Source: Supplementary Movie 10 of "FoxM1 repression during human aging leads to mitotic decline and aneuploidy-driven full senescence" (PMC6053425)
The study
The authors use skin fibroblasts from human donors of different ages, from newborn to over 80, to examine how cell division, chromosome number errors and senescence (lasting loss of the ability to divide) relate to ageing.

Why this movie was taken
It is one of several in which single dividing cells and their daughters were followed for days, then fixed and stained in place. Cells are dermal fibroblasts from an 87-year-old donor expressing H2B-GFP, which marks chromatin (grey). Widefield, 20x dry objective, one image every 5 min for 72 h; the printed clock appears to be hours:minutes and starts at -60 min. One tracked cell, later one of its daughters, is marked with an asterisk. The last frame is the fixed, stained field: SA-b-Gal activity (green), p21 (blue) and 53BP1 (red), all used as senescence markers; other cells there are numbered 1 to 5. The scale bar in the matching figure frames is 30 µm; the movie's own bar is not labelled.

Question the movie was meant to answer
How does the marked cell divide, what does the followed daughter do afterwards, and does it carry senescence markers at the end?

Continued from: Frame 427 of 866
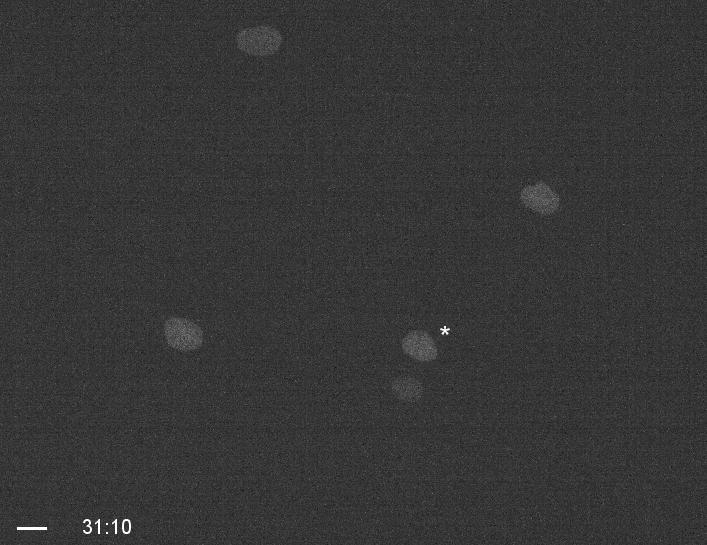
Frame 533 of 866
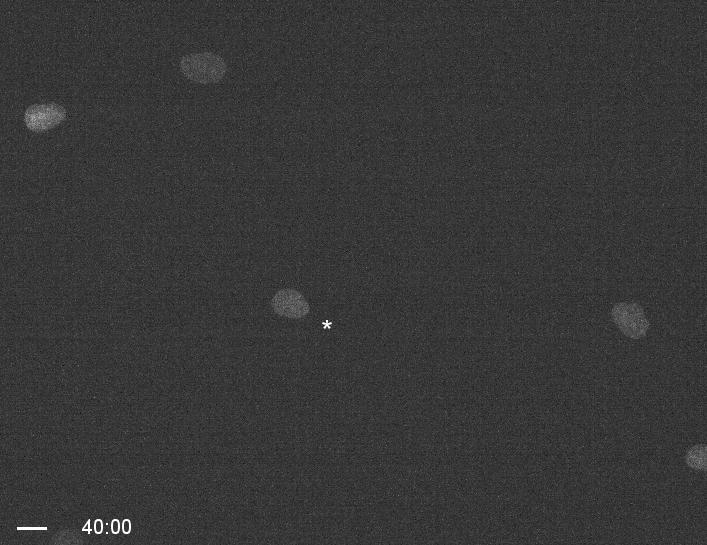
The followed daughter still has not divided 40 hours after envelope breakdown. A mitosis between samples should have left two nuclei, but only one evenly filled oval nucleus is present, with no resolved micronucleus. A second cycle is now looking slow or stopped, though delay, quiescence and senescence remain indistinguishable.

The cell stays motile. It moves about two and a half nuclear lengths away from the dim neighbour by 32:50, stalls with a slight reversal until about 39:10, then moves off again. The departure may be contact inhibition of locomotion, with touching cells repolarising apart, but their edges are unlabelled. The dim neighbour stays put at first, then passes by and migrates out.

The probable sister has not divided either; it travels about four lengths, fastest from 35:40 to 37:00, then almost stops, its outline still uneven. The left-hand neighbour migrates out, and a much brighter nucleus enters nearby with nearly twice the total H2B-GFP of the two daughters. It does not fade over its first hours under the same light, so it more likely expresses more reporter or holds more DNA than escaped bleaching.

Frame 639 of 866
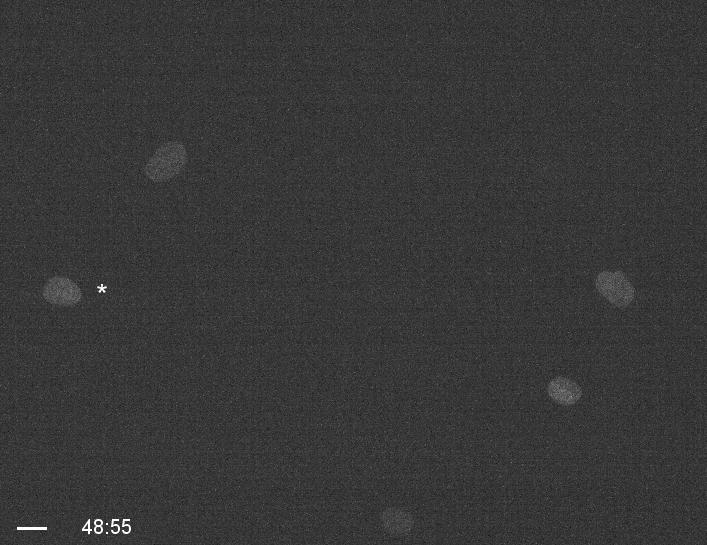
The followed daughter is still in interphase 49 hours after envelope breakdown, with one evenly filled nucleus, no marked enlargement and no resolved micronucleus. Its probable sister, still uneven in outline, has not divided either. In other cultured cells, stress or DNA damage in the mother can bias both daughters toward a p21-dependent pause, so a shared inherited signal is plausible. No second mitosis appears in any neighbour that stays in view, so old-donor physiology, sparse mitogens or light stress could be slowing the whole culture instead.

The cell's resumed migration fades into a stall. Its nucleus covers about two and a half lengths by 41:30, slows stepwise, and after 46:05 only wavers with a slight reversal, probably because no protrusion dominates. The upper neighbour also slows after about 44:25, and the sister moves less than one length. Another cell keeps advancing about four lengths while a dim one travels about ten, so motility has not failed across the culture.

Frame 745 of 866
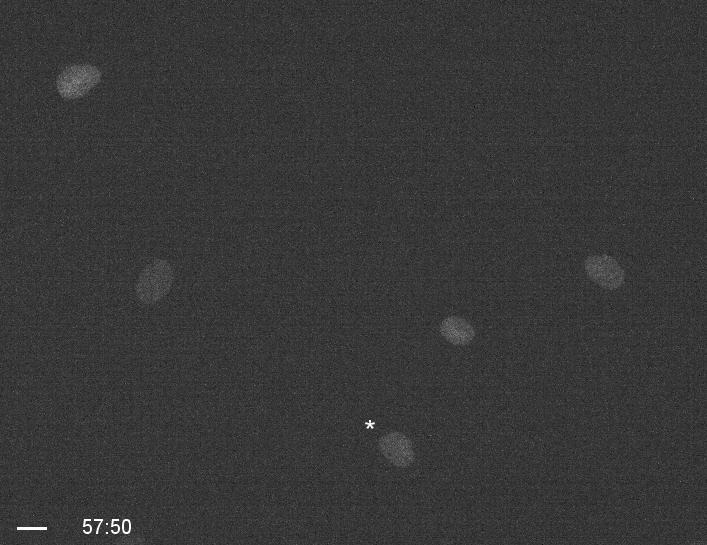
The followed daughter breaks out of its stall, so that was a pause and not a loss of motility. Its nucleus runs about five lengths by 50:25, including nearly two lengths in 10 minutes, as fast as any step since its birth, then slows to about two lengths by 51:45 and less than one per sample after that. Probably one protrusion took over and then weakened, though the cell edges are unlabelled. At nearly 58 hours after envelope breakdown it still has one evenly filled nucleus, with no condensation or resolved micronucleus. Its area is about a quarter larger than at 12 h, most of that gained by 31 h. Prolonged arrest is now more likely than simple delay, but quiescence and senescence can only be separated by markers.

The probable sister has not divided either and stays within about one length. The smaller right-hand neighbour advances more than three lengths, then nearly stops. The upper one turns and moves about two and a half lengths after 51:45. A bright nucleus migrates in and slows. It dims slightly as it broadens while its total signal stays almost constant, so its cell is probably spreading, with little bleaching.

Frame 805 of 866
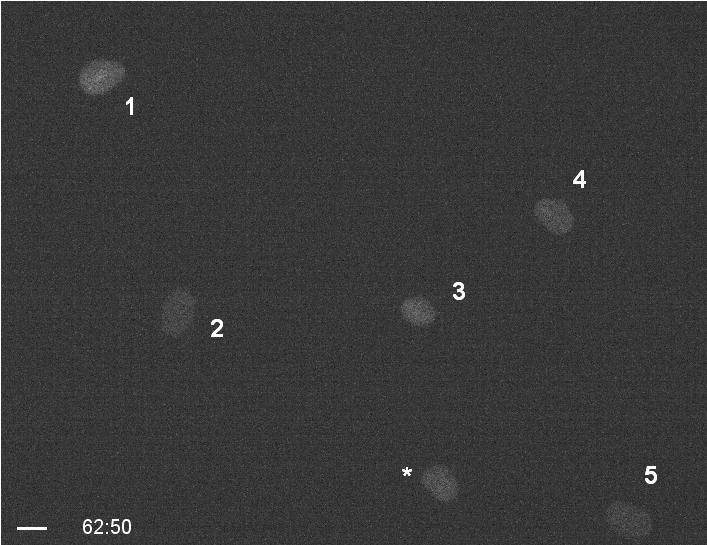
The followed daughter is still in interphase nearly 63 hours after envelope breakdown, so the case for prolonged arrest strengthens, though quiescence remains possible. It keeps one evenly filled nucleus, with no condensation or resolved micronucleus. A dim reporter would hide a very small micronucleus.

Its migration partly revives: the nucleus moves about one and a half lengths by 61:10, then almost stops, probably as a weak protrusion gains and loses traction. Cell 4 migrates about two lengths the other way and stalls at a similar time, whereas cell 3 barely moves until 60:20 and then advances about a length. Cell 5 has entered near the followed cell and slows, while cell 1 only creeps. This uncoordinated motility argues against a general decline in viability.

None of the numbered cells divides while in view. Cell 4 is the followed daughter's sister, whose nucleus can be traced without a gap from anaphase, so both daughters of this mitosis have gone nearly 63 hours without dividing. The numbers let each live nucleus be matched to its senescence staining, the test H2B-GFP cannot provide, and the sisters can now be compared directly.

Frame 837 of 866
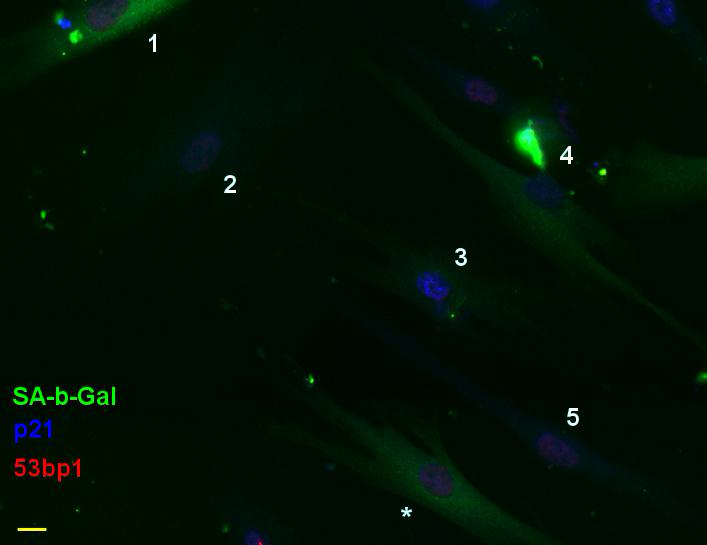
The followed daughter ends with signals of a possibly senescent cell, but not an unambiguous one. SA-β-Gal signal fills its cytoplasm, more than in cells 2, 3, 4 and 5 though less than in cell 1, and its single nucleus carries both p21 and 53BP1. SA-β-Gal reflects expanded lysosomal content, p21 inhibits CDKs, and 53BP1 gathers at DNA breaks. Its 53BP1 is among the strongest of the numbered cells but is diffuse, and diffuse nuclear 53BP1 also occurs without damage; its p21 is mid-range. A related study of elderly dermal fibroblasts scored cells as p21 with at least one 53BP1 focus, and as more than five SA-β-Gal granules (PMC7202060). Neither foci nor granules are resolved here. With no division seen up to 62:50, the balance shifts toward senescence without excluding quiescence.

The sister, cell 4, also never divided, yet has intermediate SA-β-Gal, somewhat weaker p21 and almost no 53BP1; the intense deposit beside it is probably debris. Sustained 53BP1-marked damage is therefore not an obvious requirement for the shared arrest. Cell 1 matches the followed cell in p21 and 53BP1 with stronger SA-β-Gal. Cell 3 has at least twice the p21 of any other numbered cell but little SA-β-Gal and about half the followed cell's 53BP1, and cell 5 has nuclear p21 and 53BP1 with little SA-β-Gal.

Cells 2 and 5 lie several nuclear lengths from their last live positions, so some time passed unseen before fixation. The staining reveals the followed cell's elongated body with branched processes, consistent with its polarised migration.

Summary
When the spindle checkpoint is satisfied, a cell separates its sister chromatids, and each daughter then cycles again or arrests, with p21 blocking CDKs if stress or DNA damage signalling persists. H2B-GFP reports only the chromatin side of this.

The marked fibroblast kept an interphase nucleus until -00:10, broke down its envelope at 00:00, showed a chromosome ring at 00:10 and a lobed cluster at 00:20, and had separated its chromatin into two masses by 00:30. Each daughter received about half of the H2B-GFP. The followed daughter had a smooth oval nucleus by 04:30. It then remained in interphase until live imaging ended near 63 h, with no second mitosis or resolved micronucleus, while its nuclear area grew by about a quarter after 12 h. Its sister, traceable throughout and labelled cell 4 at the end, did not divide either.

The followed cell migrated in bursts, at about two nuclear lengths per hour, until about 17 h, probably by cycles of protrusion and rear release. Migration was mostly slower afterwards, below one length per hour on average, with stalls and a brief fast run near 50 h. After fixation, its cytoplasm showed moderate SA-β-Gal and its nucleus carried p21 and diffuse 53BP1, so senescence is plausible but not proven.

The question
The movie answers this partly. The marked cell divides in two without long mitotic arrest: between frames 3 and 107 its chromatin goes from envelope breakdown to two masses within 30 minutes. The companion movie of an 87-year-donor cell whose daughter cycles again shows the same 30 minutes, so mitotic length alone does not predict the fate. No lagging chromatid is resolved, and none of the micronuclei visible in the companion mis-segregation movie appears here. A small one, or a wrong chromosome number, cannot be excluded.

The followed daughter does not divide again; frames 107 to 805 show one interphase nucleus in a motile cell. In that cycling companion, recorded under the same protocol, the daughter re-enters mitosis at about 22 h, so 63 h is far beyond what this donor's cells can need. Frame 837 shows that it does carry SA-β-Gal, p21 and 53BP1 signal. Whether each counts as positive depends on thresholds not shown, and neither 53BP1 foci nor SA-β-Gal granules are resolved. The movie cannot show when the markers rose, whether arrest is permanent, or whether this mitosis caused it.

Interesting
The two sisters share a long arrest but not its markers. The followed daughter has clear nuclear 53BP1, while cell 4 has almost none, with less SA-β-Gal and slightly less p21. In unperturbed RPE1 cells, p21 levels correlate strongly between sisters, yet in 29% of mitoses only one sister shows a 53BP1 focus (PMC5364389). An inherited p21-raising signal could therefore stop both here, with damage marking only one. I am confident of the lineage and of the 53BP1 difference, less of its cause. Live p21 and 53BP1 reporters through the mother's G2 and both daughters, with chromosome FISH at the end, would test it.

Senescence markers also diverge between other neighbours. Cell 3 has strong p21 but little SA-β-Gal, whereas cell 1 has the strongest SA-β-Gal with ordinary p21. These could be stages of arrest or separate routes into it. Live p21 and CDK-activity reporters, followed by the same staining, would separate these.

The followed daughter stays motile despite its likely arrest, but slows after about 17 h. Rising adhesion, arrest-linked cytoskeletal change, crowding or light stress could explain this. The slowing is clear; its cause is a guess. Tracking many cells with live p21 and actin reporters, at different light doses, would separate these.

The sister keeps an uneven nuclear outline for most of the movie, and its chromatin mass was already notched an hour after envelope breakdown. A defect in nuclear reassembly is possible; lamin labelling of both sisters would test it.

